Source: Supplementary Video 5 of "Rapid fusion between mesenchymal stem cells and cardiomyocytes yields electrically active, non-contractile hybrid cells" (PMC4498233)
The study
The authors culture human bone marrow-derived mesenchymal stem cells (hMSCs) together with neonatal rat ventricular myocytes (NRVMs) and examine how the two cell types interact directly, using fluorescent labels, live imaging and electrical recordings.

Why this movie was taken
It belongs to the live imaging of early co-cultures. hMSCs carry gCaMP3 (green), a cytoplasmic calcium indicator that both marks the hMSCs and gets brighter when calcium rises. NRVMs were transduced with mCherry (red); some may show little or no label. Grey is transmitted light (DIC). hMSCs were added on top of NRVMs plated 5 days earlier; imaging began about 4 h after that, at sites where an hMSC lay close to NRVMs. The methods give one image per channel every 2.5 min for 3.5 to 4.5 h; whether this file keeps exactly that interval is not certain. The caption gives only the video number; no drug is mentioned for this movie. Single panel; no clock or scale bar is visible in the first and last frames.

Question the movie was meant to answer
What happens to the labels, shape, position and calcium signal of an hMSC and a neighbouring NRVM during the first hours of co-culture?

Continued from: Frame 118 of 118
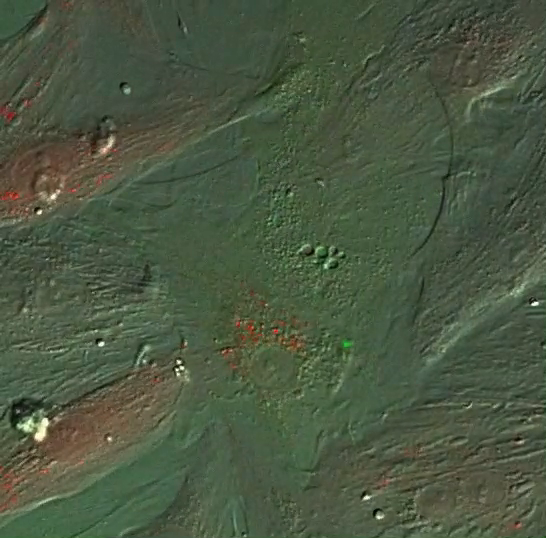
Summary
An hMSC and an mCherry-labelled neighbour, presumably an NRVM, exchanged cytoplasmic protein and then shared calcium signals. Times assume 2.5 min per frame; since 118 frames would then exceed the stated 4.5 h, treat them as approximate. At frame 1 the labels lay mostly apart. Around frames 9–10 (about 20–22 min), mCherry left the neighbour and appeared in the hMSC, and gCaMP3 filled the neighbour within about one interval; both are too large for gap junctions, so a membrane opening had probably formed. The ridge between the cells faded by about frame 31. Calcium then rose and fell repeatedly to frame 112, with no long silence: after frames 18, 32 and 47, further rises came at frames 55, 58, 64 and 69, and from frame 79 (about 3.2 h) every few frames. Nearby NRVMs were usually caught shortened in the same frames, so most rises are probably beats sampled sparsely. The granular hMSC body responded in part at most rises in frames 43–69 and fully from frame 79. mCherry puncta stayed beside the recipient's nucleus throughout.

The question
Largely answered. Label transfer goes both ways: gCaMP3 into the neighbour, still there when calcium is low (frames 11, 48), and diffuse mCherry into the hMSC, weak but covering its outline by frame 11. Both cells stayed attached and spread, and their boundary faded; the hMSC remodelled its edges and blebs. The calcium signal changed repeatedly, mostly in recipient and arm at frames 12–38 and including the hMSC body later. Neighbouring NRVMs contracted; the joined cell itself showed no clear shortening. The movie does not prove full rather than partial fusion, that the recipient is an NRVM, or how fast calcium spreads.

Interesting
First, calcium in the joined cells follows the beating layer. In 18 of 24 frames with neighbours shortened, calcium was up, against about 7 expected if the timings were unrelated. Electrical coupling to the layer is the simplest reading; a stretch response is possible. Imaging many frames per second with a membrane-voltage dye would show conduction, and blocking gap junctions would test the link.

Second, the calcium-sharing territory widened over hours after protein transfer. The body's rise was near zero to a sixth of the recipient's at frames 13–33, about half at frames 43, 47 and 69, and mostly half to nearly all from 79. The opening may have enlarged, or the hMSC's stores become excitable. I am fairly sure of the widening, not its cause; photobleaching gCaMP3 on one side at intervals would measure the connection.

Third, diffuse and nuclear mCherry left the recipient within about half an hour of the opening while puncta stayed and neighbouring nuclei kept their label. Free protein probably diluted into the hMSC while lysosome-bound protein stayed. Photoactivatable cytosolic and lysosomal markers would separate these.

